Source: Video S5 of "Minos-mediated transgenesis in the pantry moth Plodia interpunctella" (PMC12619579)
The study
The authors inject early moth embryos with mRNA for the Minos transposase (from a fly) plus a donor plasmid, then cross the injected animals and screen later generations for fluorescent markers. The strain is white-eyed (wFog), with a more translucent larval cuticle than usual.

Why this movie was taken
To document screening of a new marker in live, intact G2 larvae (second generation after the injected one). The donor plasmid carries two cassettes: 3xP3::mCherry (red, not shown in this movie) and FibL::mBaoJin, in which about 1 kb of the promoter of the Plodia silk gene Fibroin-L drives the green fluorescent protein mBaoJin. Single view through a fluorescence stereomicroscope with a GFP filter set; the signal is displayed blue/green. Cuticle can autofluoresce in this channel. A few larvae are shown, at normal speed. Larval instar, scale, frame interval and clock are not given.

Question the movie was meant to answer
Where in the larvae is fluorescence seen in the GFP channel, how does it compare with the rest of the body and surroundings, and how does it look as the larvae are viewed?

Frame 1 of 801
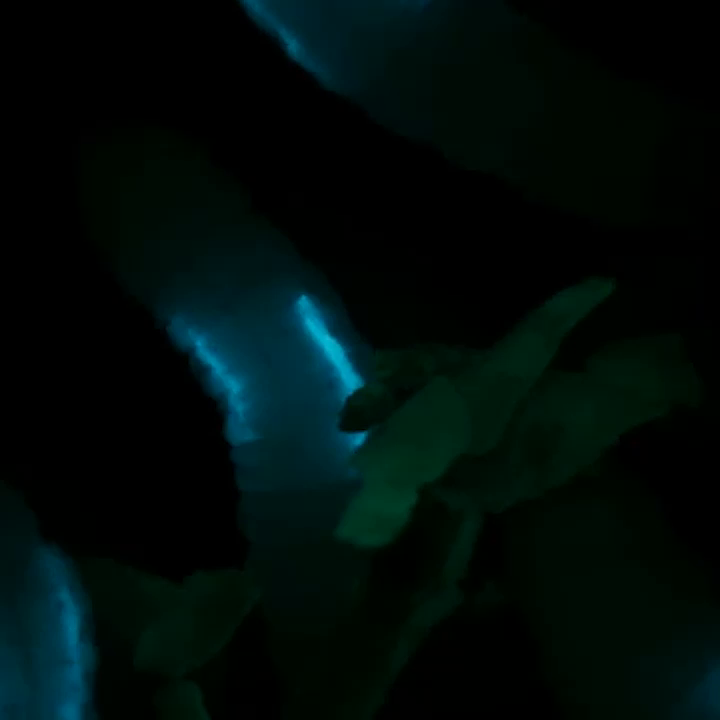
The system is the silk-making apparatus of a live caterpillar. Its two silk glands are modified labial glands, long tubes that join at the spinneret below the mouth. The posterior gland cells secrete fibroin heavy chain, Fibroin-L and P25 into the lumen, and more anterior regions add sericins. In dissected Plodia glands, Fibroin-L transcripts are specific to the posterior part. That part runs beside the gut in abdominal segments 3 to 5, while the thick middle gland lies beneath the gut further forward, from the second thoracic segment (PMC12661448). Here about 1 kb of the Fibroin-L promoter drives mBaoJin, so the movie tests whether that short sequence is enough to confine expression to silk gland cells, and whether the glow can be screened through intact, translucent cuticle.

The reporter is already on: the central larva carries two bright, narrow bands, one along each flank, over a limited stretch of the trunk, while the body beyond them is nearly dark. That is the place and length expected of posterior silk glands, and it fits cuticle autofluorescence poorly, which should follow the whole body surface. The weaker haze between the bands is probably mBaoJin light scattered by tissue. Neighbouring larvae also show flank signal, whereas the surrounding flakes, probably food or bedding, glow only dimly. The frame cannot separate protein in gland cells from protein in the lumen.

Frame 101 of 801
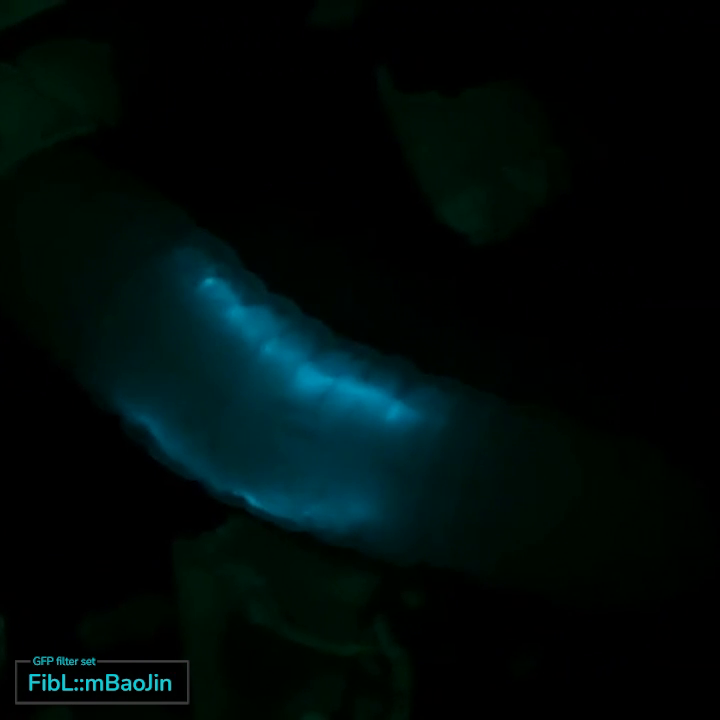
The larva that opened the movie starts to crawl off, and the same expression pattern appears in a second sibling, so it is not a quirk of one larva. The opening larva first bends at the level of its glands and disturbs the flakes beside it. Then, around frame 26, its dark end suddenly pulls out from under the flakes, and the near ends of its mBaoJin bands jump by roughly half a body width in the same direction. This is probably the trailing end being drawn up as trunk muscles shorten, with the glands carried along.

As the view moves to the sibling, its mBaoJin again forms two lengthwise bands over the middle of the trunk, with both ends of the body nearly dark. This larva lies rolled somewhat toward us, so one band sits well inside the outline. A dim, scalloped rim of body wall remains outside that band, which strengthens the case for an internal source over cuticle autofluorescence. The band is knotted rather than smooth, probably because the gland tube is folded, or because body-wall folds, muscle and fat body partly mask it. Differences in brightness between the two sides probably reflect depth and tilt, since promoter activity would not change visibly in moments like these.

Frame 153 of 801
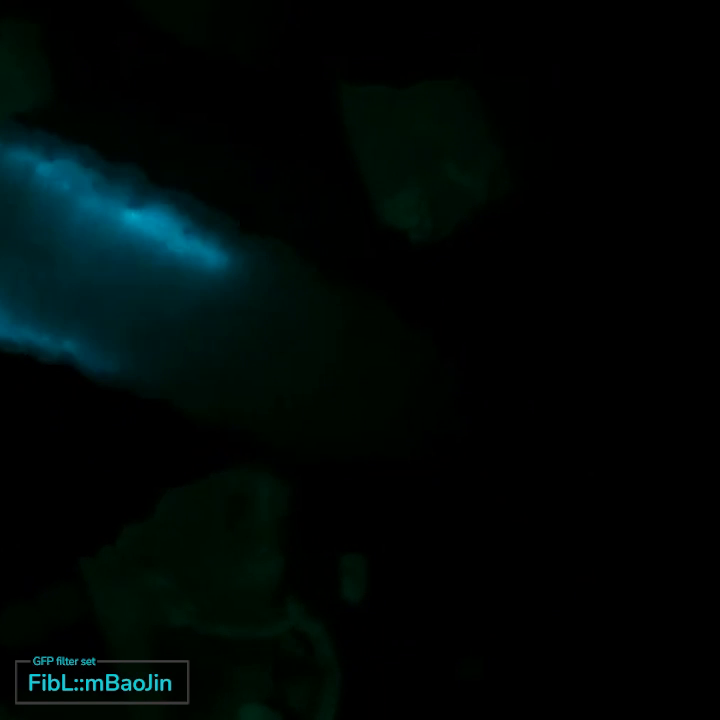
The larva starts to crawl, and its silk glands do not simply ride along with the body wall. At first it keeps its place among the flakes. It then straightens and slides along its own axis past them, uncovering a small particle it had been hiding. If it is moving head first, as caterpillars usually do, the dark trailing end is the tail, though no head is visible to confirm this.

As the trunk straightens, the mBaoJin bands change from bent and knotted to straighter and slightly longer. Near the end of the interval the glands surge: both band ends jump toward the leading end by up to about half a body width, and the lower band folds into a hook, while the tail edge moves on more evenly. A few frames later the upper band slips back by about a third of a body width and the hook opens again. The dark stretch between glands and tail therefore lengthens and shortens. Such quick, reversible sliding and folding fits soft tubes pushed by trunk muscle and body fluid, with body roll as a possible contributor, and is far too fast for a change in expression.

The two bands stop at nearly the same body level, and the trunk behind stays about as dim as the flakes.

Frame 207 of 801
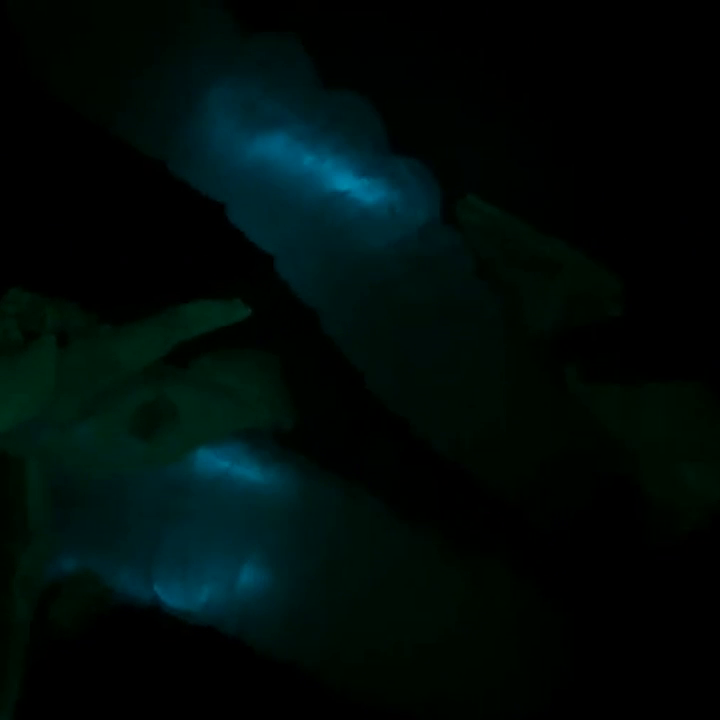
As this larva, called the first larva from here on, moves further, its silk glands go on shuttling inside it. Relative to the flakes, the tail edge advances fairly steadily, but the ends of the mBaoJin bands jump forward, slip back, then move forward again. The lower band folds into a hook, straightens and hooks again. Probably the glands are soft tubes hanging loosely in the haemolymph, pushed and folded as the trunk muscles contract. In Manduca caterpillars, the gut also slides ahead of the body wall during crawling. Rolling could add to the effect. In about the second half of the interval the tail stops advancing, yet the lower gland stays folded. The abrupt end of a band may therefore partly be a bend in the tube.

A second larva comes into view, most likely the neighbour that lay beyond the flakes at the start of the movie. Its dark end reaches forward until it overlaps a faint flake. It shows one clear band well inside its bulging body segments, with dim trunk on either side, so it is probably lying on its side with the other gland hidden. The haze over those bulges is probably gland light scattered through the body wall.

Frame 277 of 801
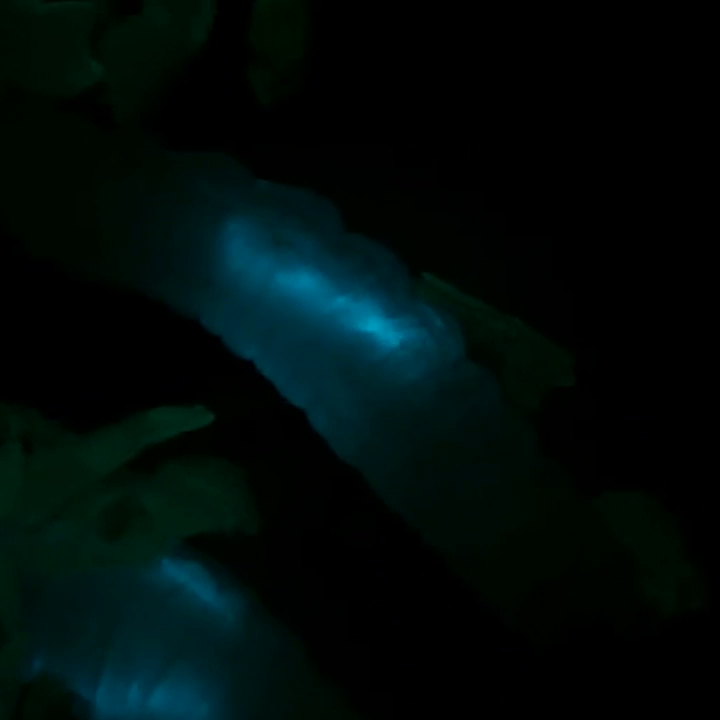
The second larva is now crawling too, and its silk gland shuttles inside the trunk much as its sibling's did. Relative to the flakes, its body slides along its own axis until a side bulge touches a flake that had lain clear of it. The mBaoJin band first runs ahead, straightening and nearly filling the leading bulge, then drops back and advances again. By the end it is re-kinked, with its rear end turned toward the body wall. This supports a slack tube pushed by muscle contraction and shifting haemolymph, although body roll could contribute; a brief smoothing of the band is probably defocus.

Scattered light fills the segments around the gland and fades over the trunk ahead, suggesting that the expressing region ends or turns deeper there.

The first larva no longer clearly advances. Its lower band breaks into crosswise streaks, probably gland folds seen between body-wall creases. Both animals keep the same restricted signal while moving, so the marker remains easy to score.

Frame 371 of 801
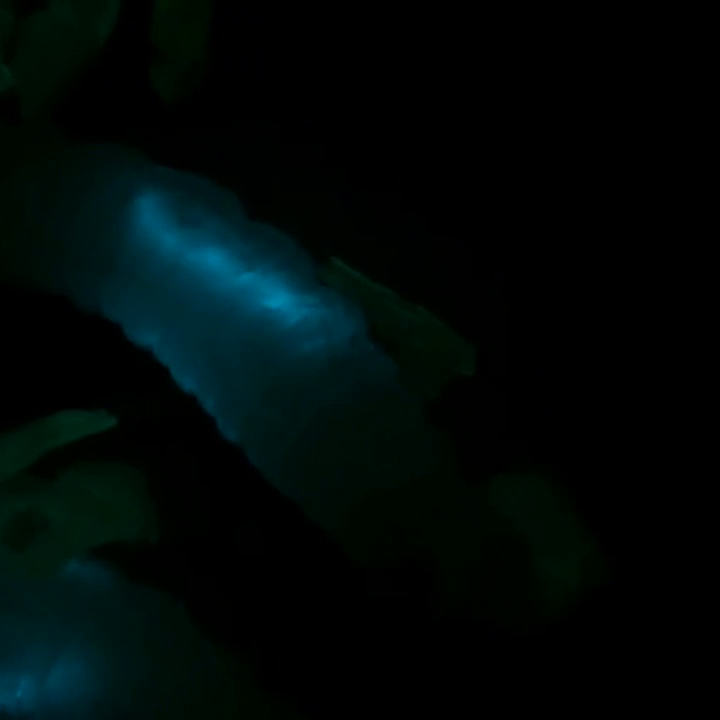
The second larva stops advancing and instead swings its front end, the end that led while it crawled. Relative to the flakes, its trunk and silk gland barely move, but the nearly dark part beyond the gland bends sideways and covers most of a faint flake, holds there, straightens to uncover it, then repeats this faster. The head is not resolved, but the larva is probably probing its surroundings; caterpillars also swing their heads while laying silk, although no thread is visible. The gland band straightens during the first bend and becomes wavy again later, probably pulled and released with the trunk.

The swinging region stays free of mBaoJin. In Plodia the thick middle silk gland runs through this front part of the trunk, and only the posterior gland expresses Fibroin-L (PMC12661448), so the darkness fits the promoter keeping its regional restriction. It also hints that little mBaoJin flows forward in the lumen, although a deep, ventral gland could be hard to see. Dim beads along the opposite margin are probably gland light caught in body-wall folds, or a little from the hidden second gland.

The first larva's upper band flares briefly early on, then dims to less than half within moments, so that gland probably rose toward the body wall and then slid or rolled deeper.

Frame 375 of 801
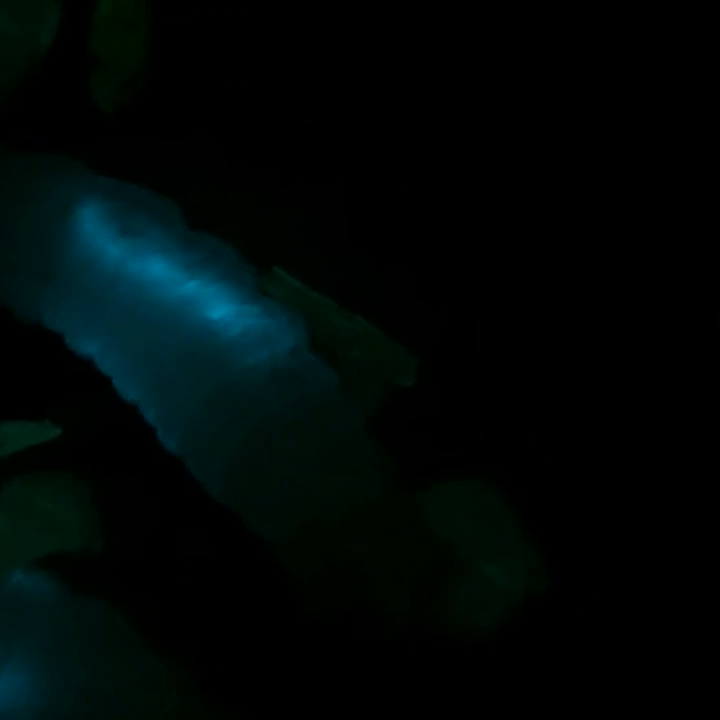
The second larva begins to draw its front end off the faint flake while the rest of its body stays put. Over these few frames more of the flake comes clear as the dark end slips back across it. Against the flakes, the gland-bearing trunk and mBaoJin band keep their place, so the sideways shift of the scene comes from the moving view and not from crawling. The silk gland keeps the same bent rear end, the same bright knots and the same fade into dim trunk ahead.

So the front segments can bend without visibly moving the gland, which agrees with the idea that trunk shortening and haemolymph, rather than the gland itself, drive the earlier shuttling. Plodia silk glands are described as tubes of a single epithelial layer (PMC12661448), so a muscular wall of their own is unlikely. The interval is too brief to be a strong test, though. The steady brightness and restricted pattern also fit stored, stable mBaoJin, since synthesis or loss would be too slow to see here.

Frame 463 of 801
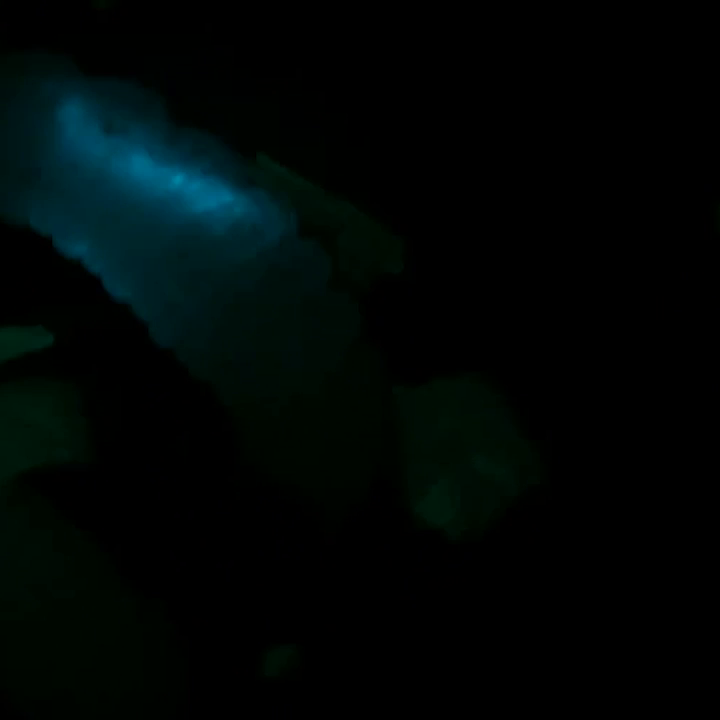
The second larva finishes swinging its front end off the faint flake and keeps it to the side, while the rest of the trunk stays put. The uncovering is complete early. After that the end makes smaller swings beside the flake, but never covers it again. Against the flake beside it, the silk gland neither advances nor retreats: its rear end keeps the same kink, and only the finer knots along the band shift, probably as segments curve and slightly fold the tube. So front-end bending alone seems to move the gland far less than crawling did. The band dims by only about a twentieth, and the flake beside it dims at least as much, which points to focus or illumination rather than loss of mBaoJin.

The first larva crawls on or turns under the flakes. Its gland glow leaves the visible trunk, partly because the view shifts, and its outline draws back by roughly a quarter of a body width relative to the flakes. The trunk left behind is about as dim as the flakes, a useful autofluorescence baseline: most of the earlier haze was probably scattered mBaoJin light.

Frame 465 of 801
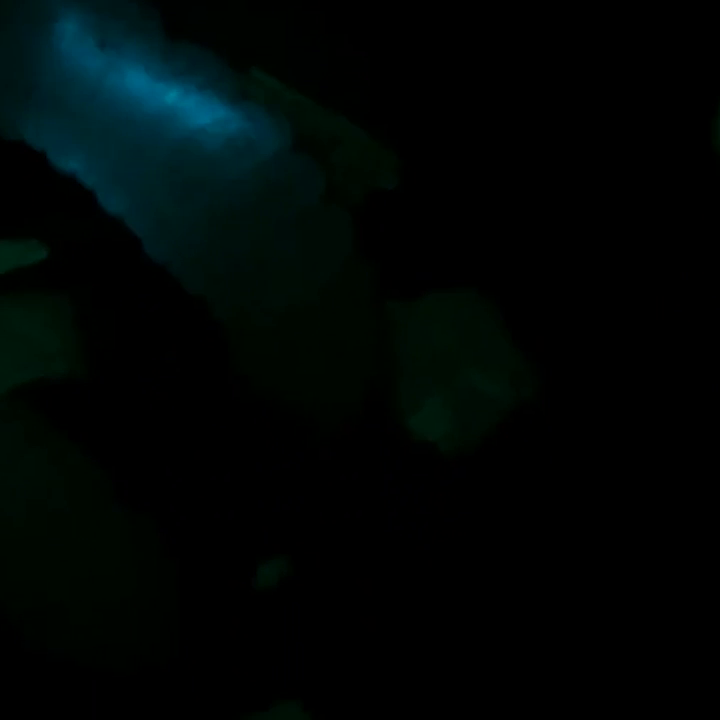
The second larva holds its pose, and neither its trunk nor its silk gland visibly moves on its own. The whole scene shifts together: the body, the mBaoJin band and the surrounding flakes keep nearly the same spacing, so the displacement comes from the view being moved and not from crawling. The front end stays bent clear of the faint flake, so the body-wall muscles are probably holding the bend for the moment.

The gland keeps its rear kink, its brightest knot and its fade into dim trunk ahead, and the glowing beads along the opposite margin stay in place too. This fits the earlier view that the tube is carried passively and shifts mainly when the trunk works, although the interval is too brief to test that. The unchanged, restricted signal says nothing new about promoter activity, since mBaoJin could not build up or disappear measurably in this time.

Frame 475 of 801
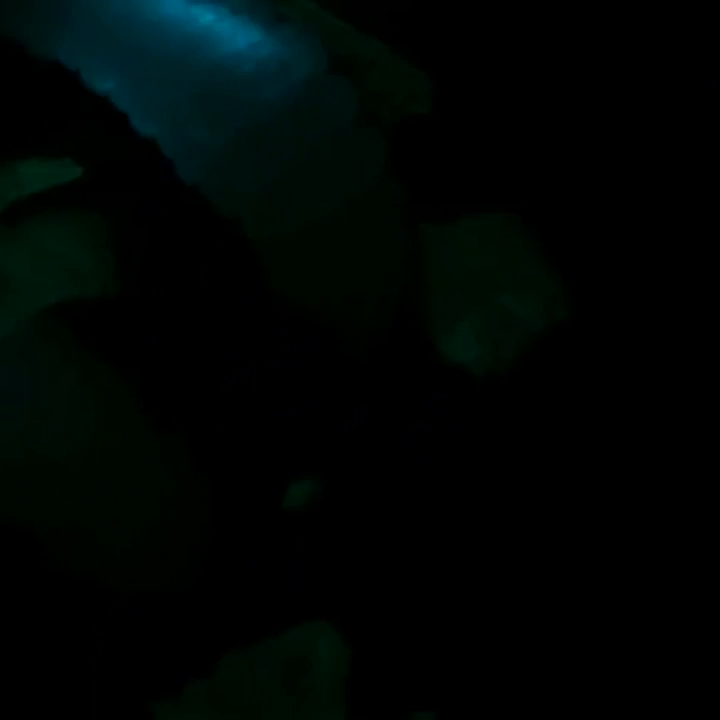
Neither larva visibly crawls over this brief interval. The second larva's trunk, its bright gland knot, the glowing beads along its opposite margin and the nearby flakes all shift by nearly the same amount, so the view is moving. Its front end still holds the sideways bend clear of the flake, and the gland shows no clear sliding relative to the trunk. Part of the gland leaves view only because of this shift, not because expression falls.

The shift also brings more of the first larva's trunk into view, and a very faint trace of gland-like glow appears at the newly exposed part. This is probably scattered mBaoJin light from a gland just out of sight. It suggests that the dark trunk seen earlier is a region without the expressing gland, and that the marker was displaced from view rather than lost. That dim stretch still works as an approximate autofluorescence baseline.

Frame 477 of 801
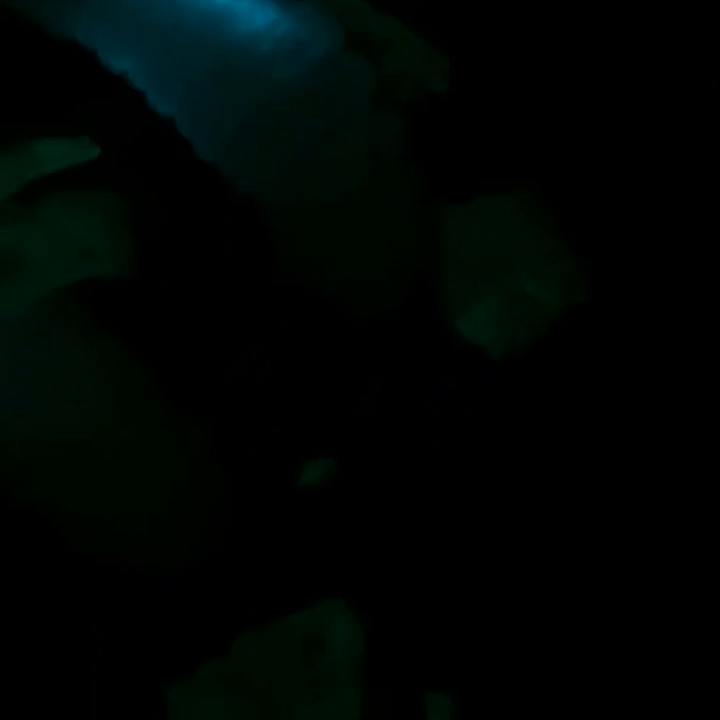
Neither larva visibly crawls or bends over these two frames. The second larva's trunk, its silk gland and the glowing beads along the opposite margin shift by nearly the same amount as the flakes around it, so the view is still being moved. Its front end stays bent and just clear of the neighbouring flake, and the gland shows no measurable sliding, which fits a tube that stays put while the trunk is at rest.

Seen brightened, the glow does not end at a sharp boundary. It steps down from one segment bulge to the next ahead of the gland, until the front end is only about as dim as autofluorescence or dimmer than the flakes. This is what mBaoJin light spreading through translucent tissue from a deeper source should look like. The first larva shows a weaker version, with its trunk dimming away from the newly exposed part, so only its far end is a fair autofluorescence baseline.

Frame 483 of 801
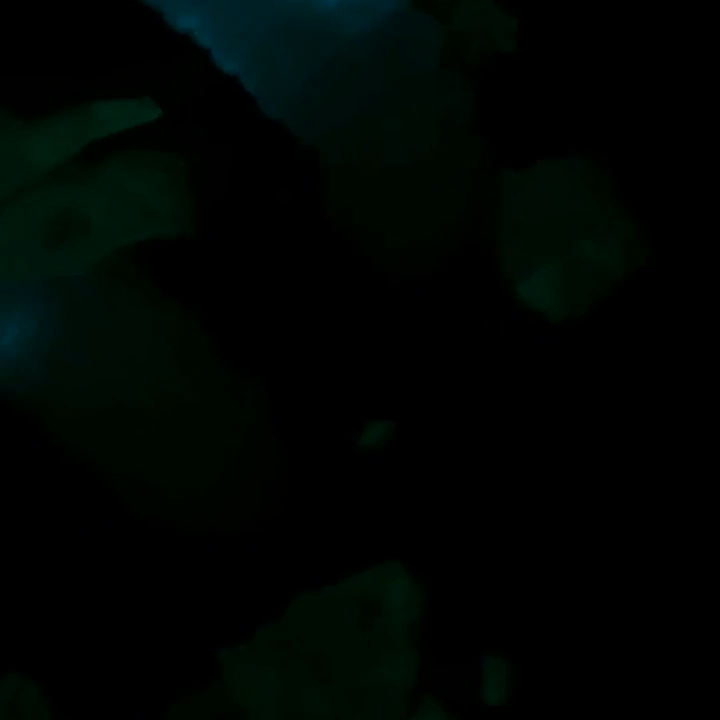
The first larva's silk gland is still lit. Its nearest end, or a bend in the tube, now comes into sight as a compact mBaoJin spot well inside the body outline, steadily more exposed as the view moves. The larva has not slid: its dark end keeps the same spacing from the small flake beside it. This confirms that the faint glow seen just before was light spreading from a gland out of sight, and that its earlier loss was displacement, not loss of expression.

Glow falls off from the spot across the trunk over a short distance, as expected for a deep source in translucent tissue, while the far end stays dimmer than the flakes. Only one spot shows; the partner gland may lie deeper, farther along the body or behind the overlapping flake.

The second larva also holds still, its front end still bent clear of the neighbouring flake. Its gland leaves view only because of the shift.

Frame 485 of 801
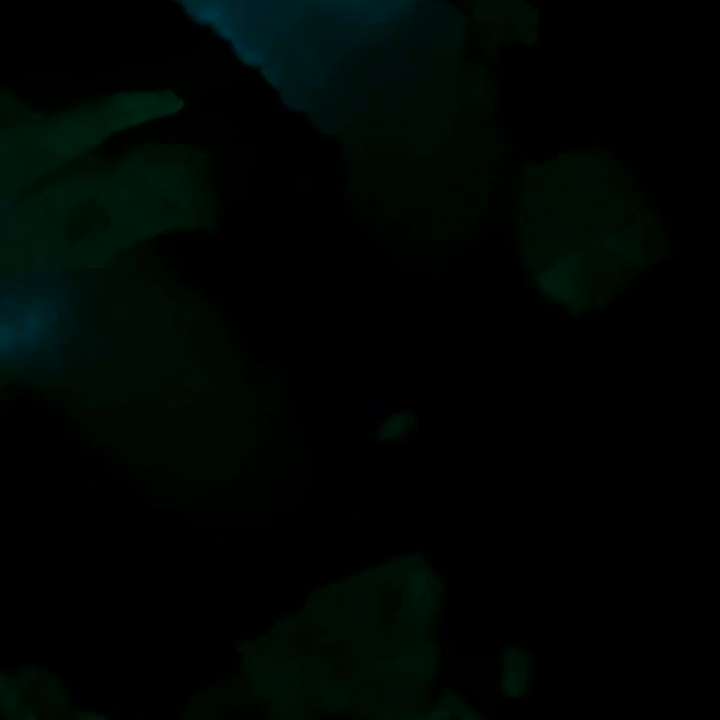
The first larva's silk gland continues beyond the compact spot seen just before. As the view shifts, a second mBaoJin patch appears next to it, with a slightly dimmer gap between. The spot was therefore the near end of a longer glowing structure, or a bend in it, and not an isolated source. The two patches are probably neighbouring folds of one tube, or one stretch of gland split by a body-wall crease, like the crosswise streaks seen earlier in this animal. The partner gland is a less likely but possible source, since the patches lie so close together.

Neither larva measurably crawls or bends: the spot, the trunk and the flakes move by nearly the same amount, so the gland is not sliding inside the body. Its glow still fades within a short distance into trunk dimmer than the flakes, so the signal remains confined and easy to tell from autofluorescence.

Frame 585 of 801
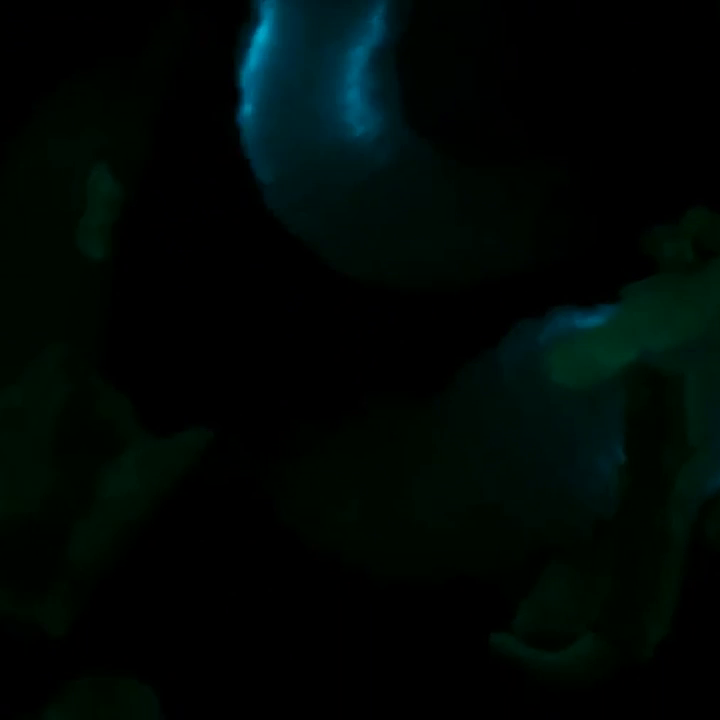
A third larva now bends its trunk into a C, and its two silk glands are reshaped differently. Its nearly dark end first hangs almost straight, then curls sideways. Still curled, it reaches steadily further forward relative to the flakes, while late in the interval the convex wall starts to follow. The larva is therefore probably crawling along its own curve with this dark end leading. Probably the muscles on the inner side shorten: that gland's mBaoJin band bunches and kinks, while the outer one follows the convex wall as a smoother arc. This differs from the second larva, whose gland barely moved during front-end swings, probably because here the bend passes through the gland-bearing segments. Both bands lie between dim stretches of trunk, so expression looks restricted to the middle of the body.

The first larva is now seen arching under the flakes with both dim ends showing. It carries a band along its opposite margin and glow on both sides of a flake crossing its lower side, which supports the earlier guess that the partner gland was hidden. Its other dim end swings down, then back outward, and the marginal band shifts against the flake, consistent with a movable gland.

